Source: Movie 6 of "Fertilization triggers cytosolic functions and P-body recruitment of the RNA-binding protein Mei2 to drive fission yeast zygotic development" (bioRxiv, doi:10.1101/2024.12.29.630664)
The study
The authors use live imaging and genetics in Schizosaccharomyces pombe to ask what Mei2, a regulator of zygotic development, does in the nucleus and in the cytosol. Starved haploid gametes mate and fuse into zygotes, which can undergo meiosis and form spores.

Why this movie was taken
It compares strains in which Mei2 is directed to different compartments. Four rows, top to bottom: untagged Mei2; endogenous Mei2 with 3mCherry flanked by two nuclear export signals (Mei2-NES-3mCherry); by two nuclear localization signals (Mei2-NLS-3mCherry); by one of each (Mei2-NES-NLS-3mCherry). Columns, left to right: brightfield; eGFP-Pcn1 (green), a DNA replication fork component expressed in addition to the native gene, which forms foci only during DNA replication; Mei2-3mCherry (magenta; no tag in the top row). Cells are on nitrogen-free medium at about 25°C. The printed clock (hr:min) runs from 00:00 to 15:50, about 10 min per frame. Scale bars 2 µm.

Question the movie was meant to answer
How does the compartment to which Mei2 is directed affect DNA replication and later development in zygotes?

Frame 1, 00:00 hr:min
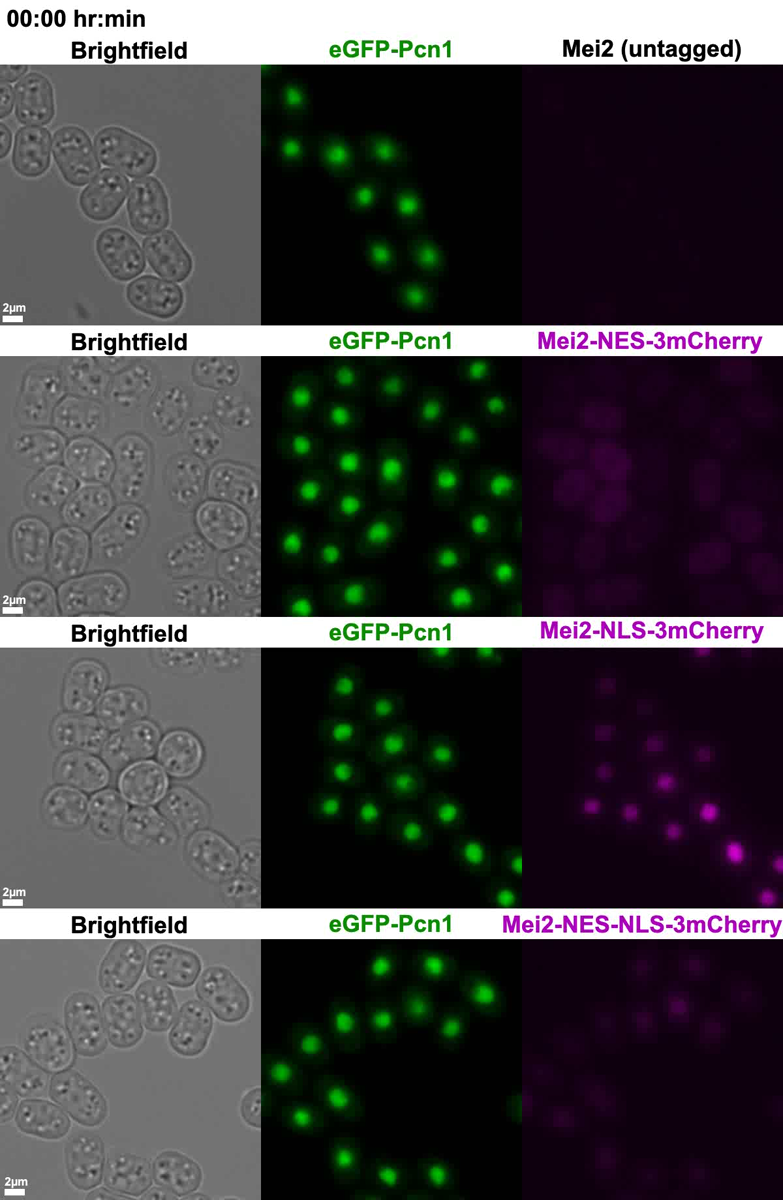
These are starved fission yeast, mostly still separate gametes of the two mating types. Nitrogen loss normally drives them toward G1 arrest as short, rounded cells and turns on Ste11, which drives mating genes and *mei2*. From other work, Pat1 kinase holds Mei2 in check until a P and an M gamete fuse; their combined mating-type factors then induce Mei3, which inhibits Pat1 and can also promote S phase without Mei2 (PMC7815208). Freed Mei2 commits the zygote to the meiotic programme: premeiotic S phase, two meiotic divisions and normally four spores. Mei2 works in the nucleus, where with meiRNA it sequesters the RNA-eliminating protein Mmi1, but much of it is cytosolic. Forcing it to one side asks which pool controls replication and which supports later development.

At time zero the cells look stubby and mostly unpaired, and each holds one compact nucleus filled smoothly with Pcn1. No replication foci are evident in any strain, so none of these cells is in S phase; smooth Pcn1 cannot tell G1 from G2. The targeting signals already work: Mei2-NES is spread faintly through the cell body without nuclear enrichment, Mei2-NLS is concentrated in nuclei at levels that vary widely between cells, and Mei2-NES-NLS is dim with slight nuclear enrichment. Nuclear Mei2 before fusion therefore does not by itself visibly trigger replication here, perhaps because Pat1 still restrains it and Mei3 is absent.

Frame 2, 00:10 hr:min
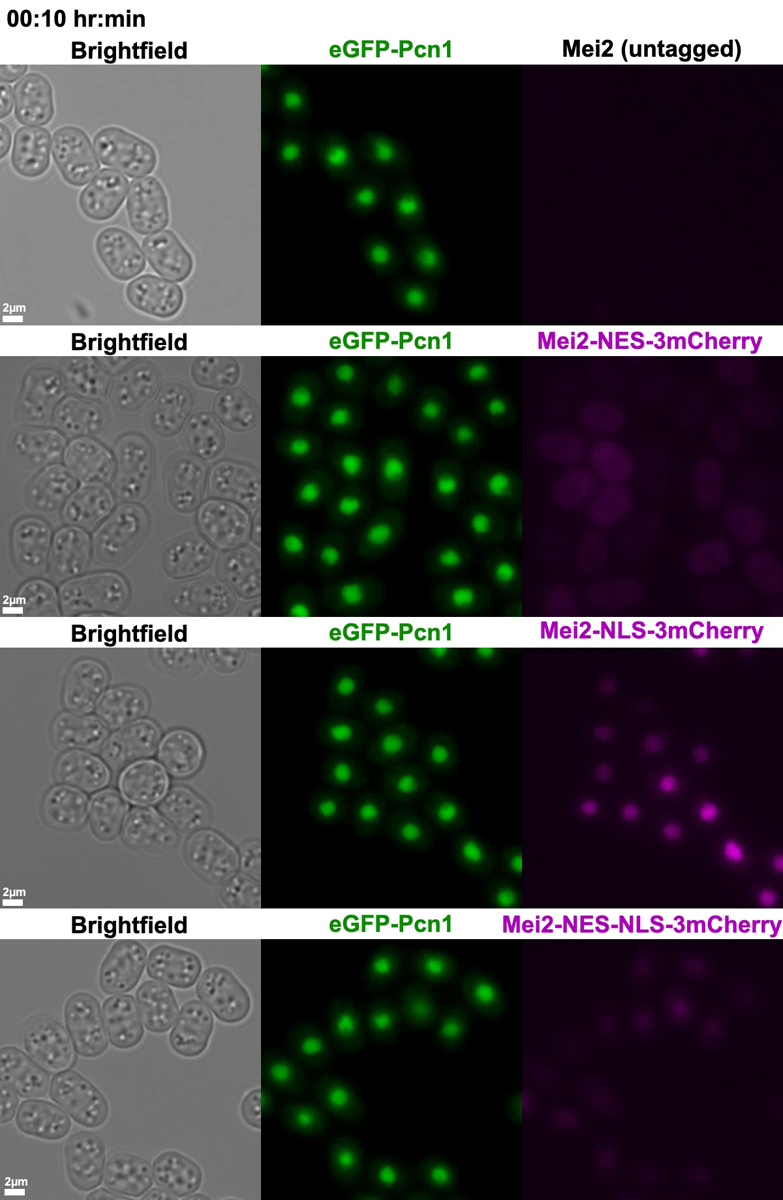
The gametes remain separate and are not replicating over these ten minutes. No pair has visibly fused, no cell has grown a clear mating projection, and Pcn1 forms no replication foci in any strain. Courtship and local wall remodelling normally take far longer than one frame interval, so this stillness is expected.

Pcn1 is not perfectly even within every nucleus. In several untagged-Mei2 cells its signal is indented on one side, probably where the nucleolus excludes it, which differs from the scattered puncta of active forks.

Mei2 also keeps its distribution in each tagged strain, with the same cells staying brighter or dimmer than their neighbours. The targeting signals therefore hold a stable steady state, and the cell-to-cell differences probably reflect how strongly each starved cell expresses *mei2*. The nuclei richest in Mei2-NLS still show no replication foci.

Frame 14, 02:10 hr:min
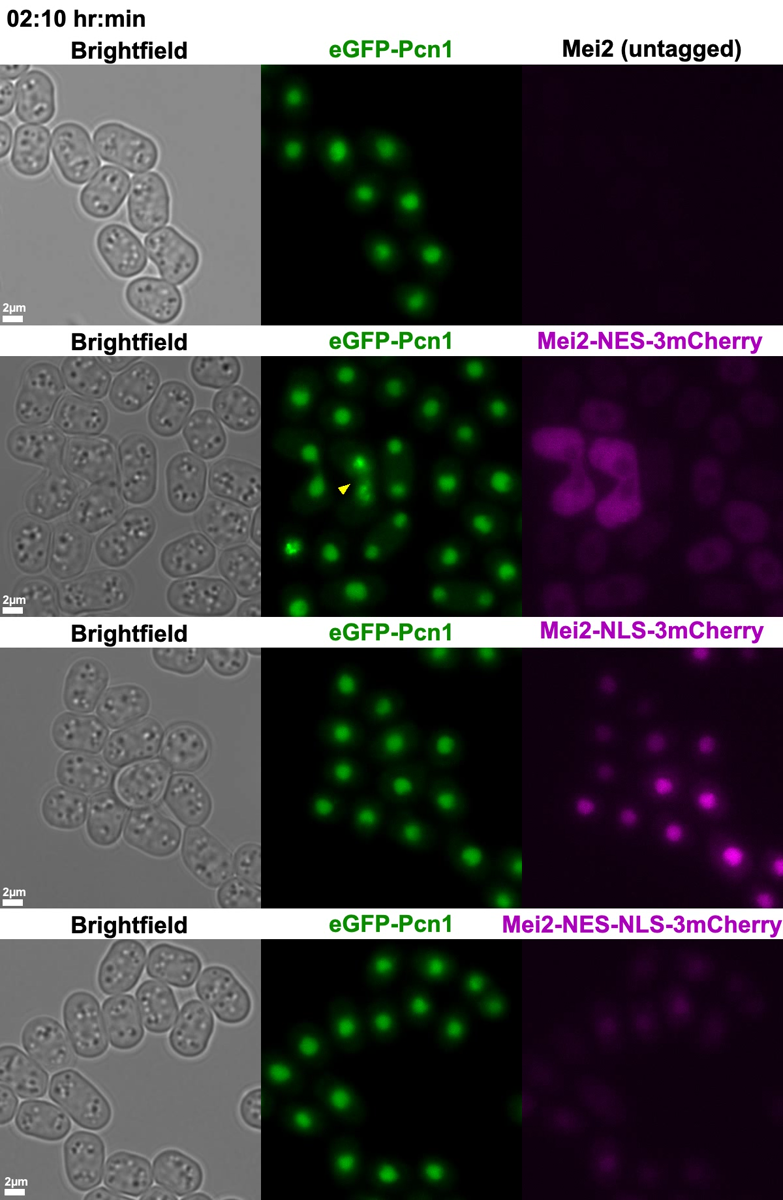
In the Mei2-NES strain, two pairs of gametes have become zygotes, and one has already entered DNA replication. Mei2-NES rises gradually in these four cells beforehand, leaving their nuclei darker. It then strengthens around fusion and runs continuously across each pair, consistent with cytoplasmic mixing and, probably, new expression. In the marked zygote, Pcn1 gathers into foci in both parental nuclei before they have fully fused. Premeiotic S phase can therefore begin soon after the partners join while Mei2 is largely cytosolic. This need not mean that cytosolic Mei2 drives it: a small nuclear pool remains possible, and in other work Mei3, made at fusion, can bring zygotes into S phase without Mei2 (PMC7815208). The other zygote still has smooth Pcn1.

Not every starved cell has stopped cycling: several Mei2-poor Mei2-NES cells and one Mei2-NES-NLS cell divide their single nucleus into two, finishing mitosis under starvation. One apparently unfused Mei2-NES cell also forms foci from about 01:20, probably mitotic-cycle replication.

Mei2-NLS and untagged cells show no clear fusion or foci, so their response to fusion remains untested.

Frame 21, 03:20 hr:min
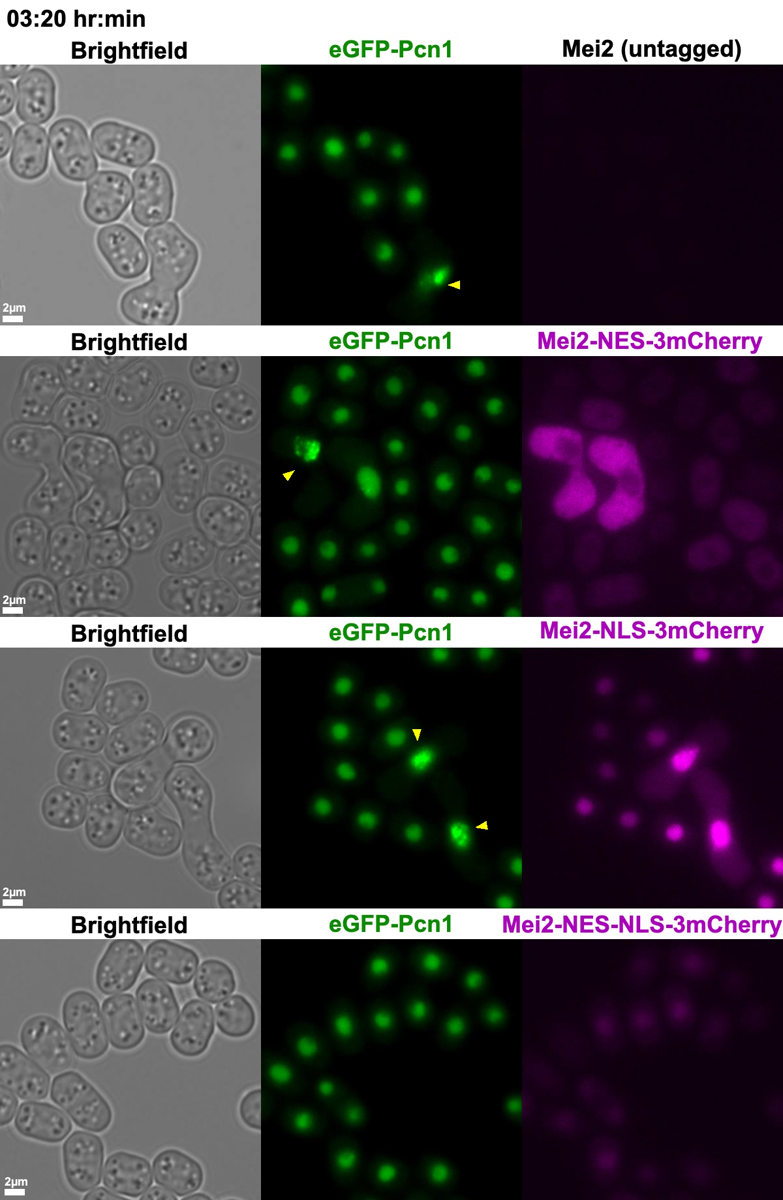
Directing Mei2 to either side of the nuclear envelope now proves compatible with premeiotic S phase. In the Mei2-NLS strain, two pairs fuse and bring together nuclei that still hold smooth Pcn1 at 03:00. Within ten minutes the nuclei merge and fill with replication foci, so fusion provides a trigger that nuclear Mei2 lacked in gametes. Mei3 is the likely trigger, by inhibiting Pat1 and also through its Mei2-independent push into S phase known from other work (PMC7815208). Mei2-NLS rises at the same time, but a faint cytosolic share also appears, so a cytosolic contribution remains possible. An untagged pair fused slightly earlier and has shown foci since about 02:40.

In the Mei2-NES strain, the first zygote completes nuclear fusion and its foci persist for about an hour, then dissolve into smooth Pcn1, suggesting bulk replication has finished. The second forms foci at about 02:30, with its two nuclei joined only by a thin bridge, and still replicates in its single merged nucleus. Mei2 stays depleted from the first zygote's nucleus throughout.

Mei2-NES-NLS cells have not mated; one divides its nucleus, as does an untagged cell, so some starved cells are still leaving the mitotic cycle.

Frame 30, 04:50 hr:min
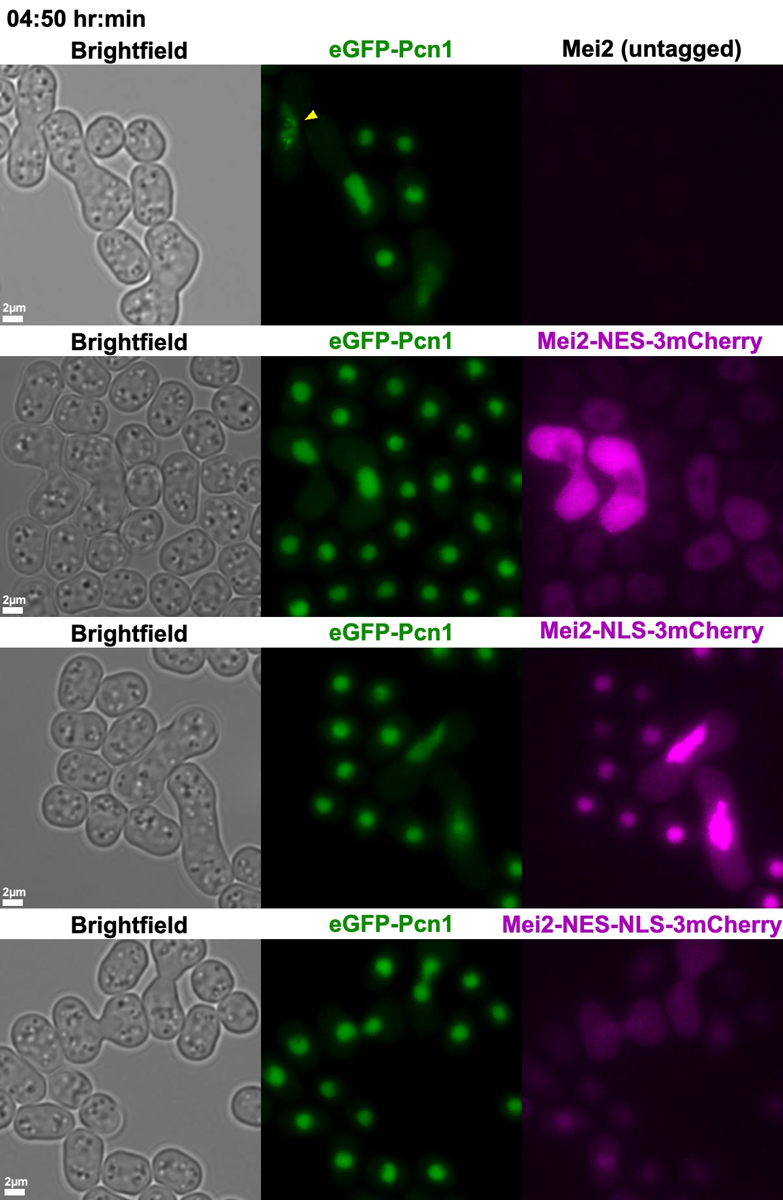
A difference after replication is emerging. The Mei2-NLS zygotes keep Pcn1 foci until about 04:20 and 04:30, then return to smooth Pcn1 as bulk S phase ends; in the later one the foci shrink to a single bright spot first, probably a late-replicating region. From late S phase their nuclei lengthen, taper and change shape from frame to frame, as does the first untagged zygote's nucleus. This probably reflects horsetail movement, in which dynein pulls the nucleus back and forth to help homologues pair; in other work replication falls early within these movements (PMC4359684). The microtubules are not visible here. Two more untagged pairs fuse and replicate, and one still has foci.

The second Mei2-NES zygote finishes replication near 04:00, yet both Mei2-NES nuclei stay fairly compact and in place, although the first finished S phase about 90 minutes ago. S phase with Mei2 mostly in the cytosol is thus perhaps not followed by the next meiotic step, possibly because too little Mei2 reaches the nucleus to restrain Mmi1. A delay remains possible.

Two Mei2-NES-NLS pairs have just fused. Mei2 rises and spreads through their cytoplasm, while their paired nuclei keep smooth Pcn1, so replication has not visibly begun.

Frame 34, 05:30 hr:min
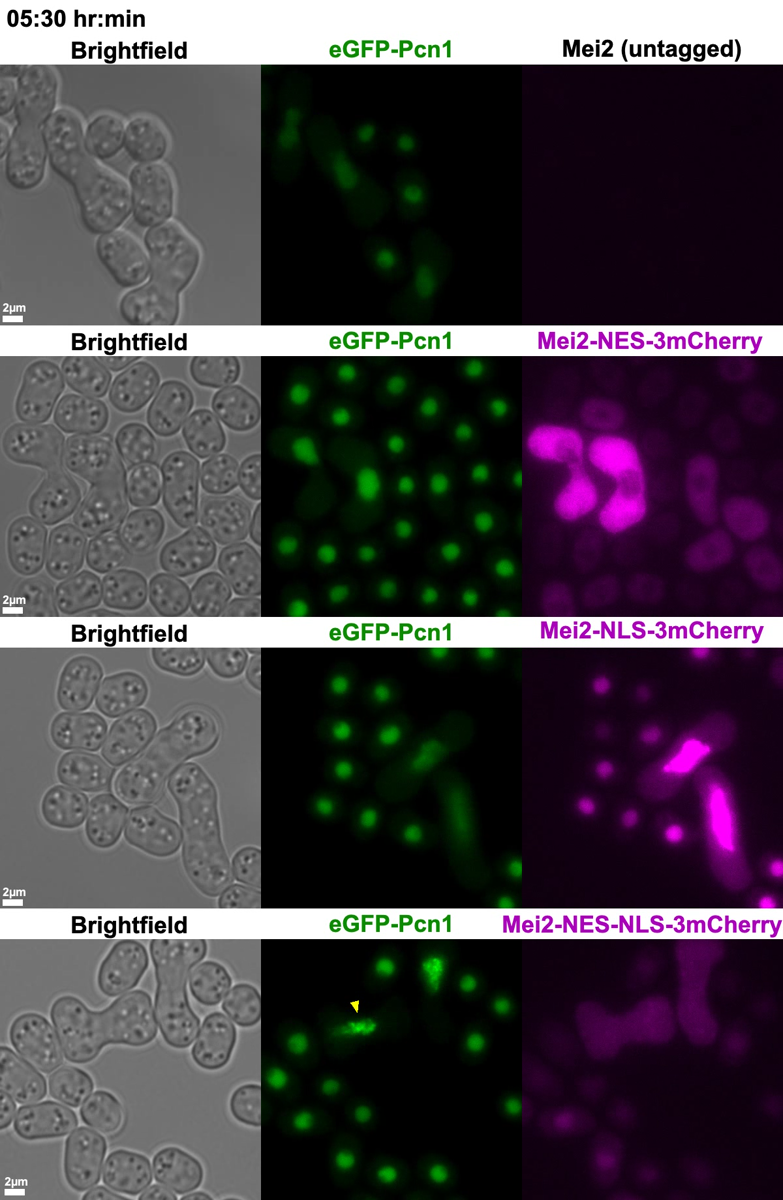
Premeiotic S phase starts in both new Mei2-NES-NLS zygotes. Pcn1 gathers into foci by 05:00, while the paired parental nuclei are still joining; each pair becomes one compact, replicating nucleus soon after, and foci persist at 05:30. Mei2-NES-NLS stays spread through the cytoplasm and much dimmer than Mei2 in the other tagged zygotes, so if the display scales match, S phase needs neither abundant Mei2 nor strong concentration in one compartment.

The last replicating untagged zygote condenses its Pcn1 into a few bright foci by 05:10 and loses them by 05:20, probably finishing late-replicating regions. The neighbouring untagged nucleus stretches along the zygote, and Mei2-NLS nuclei keep lengthening and reshaping, which supports horsetail movement. The untagged Pcn1 dimming at 05:30 coincides with a focus shift.

Both Mei2-NES nuclei hardly change position or shape, about 90 minutes or more after replication. This increasingly favours a post-S-phase block over a brief delay; one nucleus tapers toward the neck but stays put.

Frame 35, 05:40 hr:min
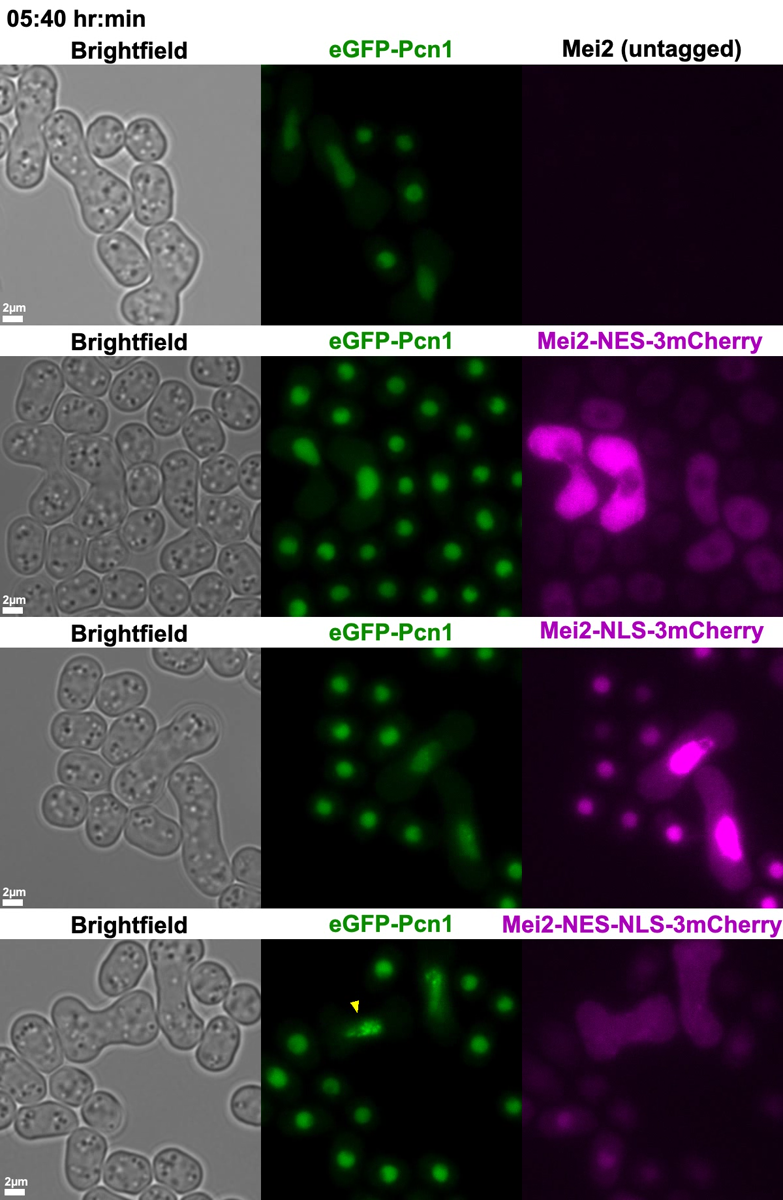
Nuclear movement continues where Mei2 can act in the nucleus. In one Mei2-NLS zygote, the long nucleus contracts within ten minutes into a broad body nearer one cell end, with a faint tail behind. The other Mei2-NLS nucleus also becomes asymmetric, broad at one end and drawn out at the other. Changes this fast fit a nucleus pulled from one leading point and partly recoiling, as expected in horsetail movement. An untagged nucleus again lies stretched along its zygote; its Pcn1 recovers as focus returns, so the earlier dimming was not loss of protein.

The two Mei2-NES-NLS zygotes now differ. The marked one keeps clustered foci in a compact nucleus, while its neighbour's nucleus lengthens, with foci mostly along one part and smoother Pcn1 elsewhere. It is probably in late S phase and starting to move before replication ends, as the Mei2-NLS zygotes did.

Both Mei2-NES nuclei stay put, one only slightly rounder, in line with the suspected block.

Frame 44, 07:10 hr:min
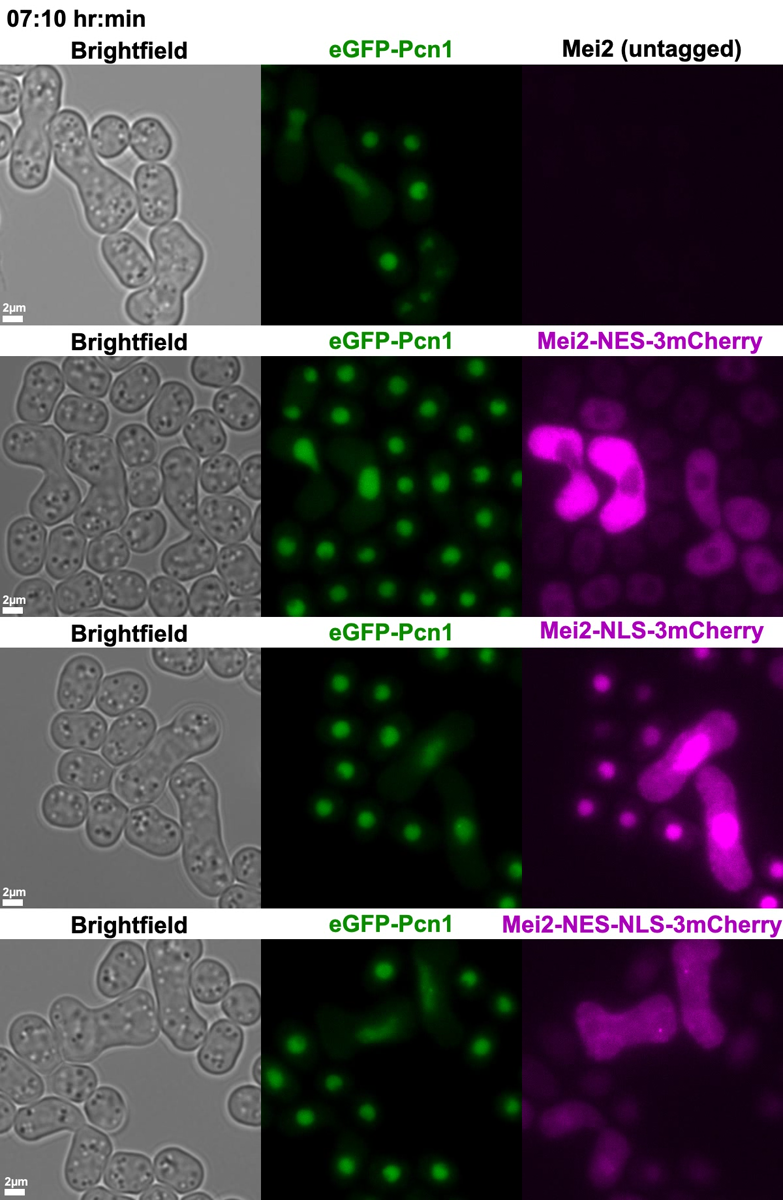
The first untagged zygote completes its meiotic divisions. Its nucleus separates into two by 05:50, as in meiosis I; Pcn1 spreads into the cytoplasm by 06:30, and four small nuclei hold it again by 07:00. A second untagged nucleus rounds up and then thins into a short rod at 07:10, probably starting meiosis I, while a third is pinched into two lobes.

Both Mei2-NES-NLS zygotes lose most replication foci soon after 05:40, and their nuclei stretch and shift. Each also shows a tiny Mei2 dot. In the marked zygote it is clear from 06:00 and travels with the nucleus, reaching opposite ends at 06:40 and 07:10. It is probably the known Mei2 dot, formed with meiRNA at the *sme2* locus, so some of this mostly cytosolic-looking Mei2 is at chromatin.

One Mei2-NLS nucleus rounds up from about 06:30, perhaps ending horsetail movement, but has not divided. Cytosolic Mei2-NLS roughly doubles in both zygotes from about 06:00 while Pcn1 stays nuclear. This argues against general leakage; synthesis outpacing import or active export of Mei2 could explain it.

Both Mei2-NES nuclei are still undivided, nearly in place and without a visible dot in this strain's last live image at 06:30, about two and a half and three hours after replication. The images then repeat, so whether a division follows cannot be seen here. Missing nuclear movement is the stronger sign of a block; a haploid neighbour still completes mitosis.

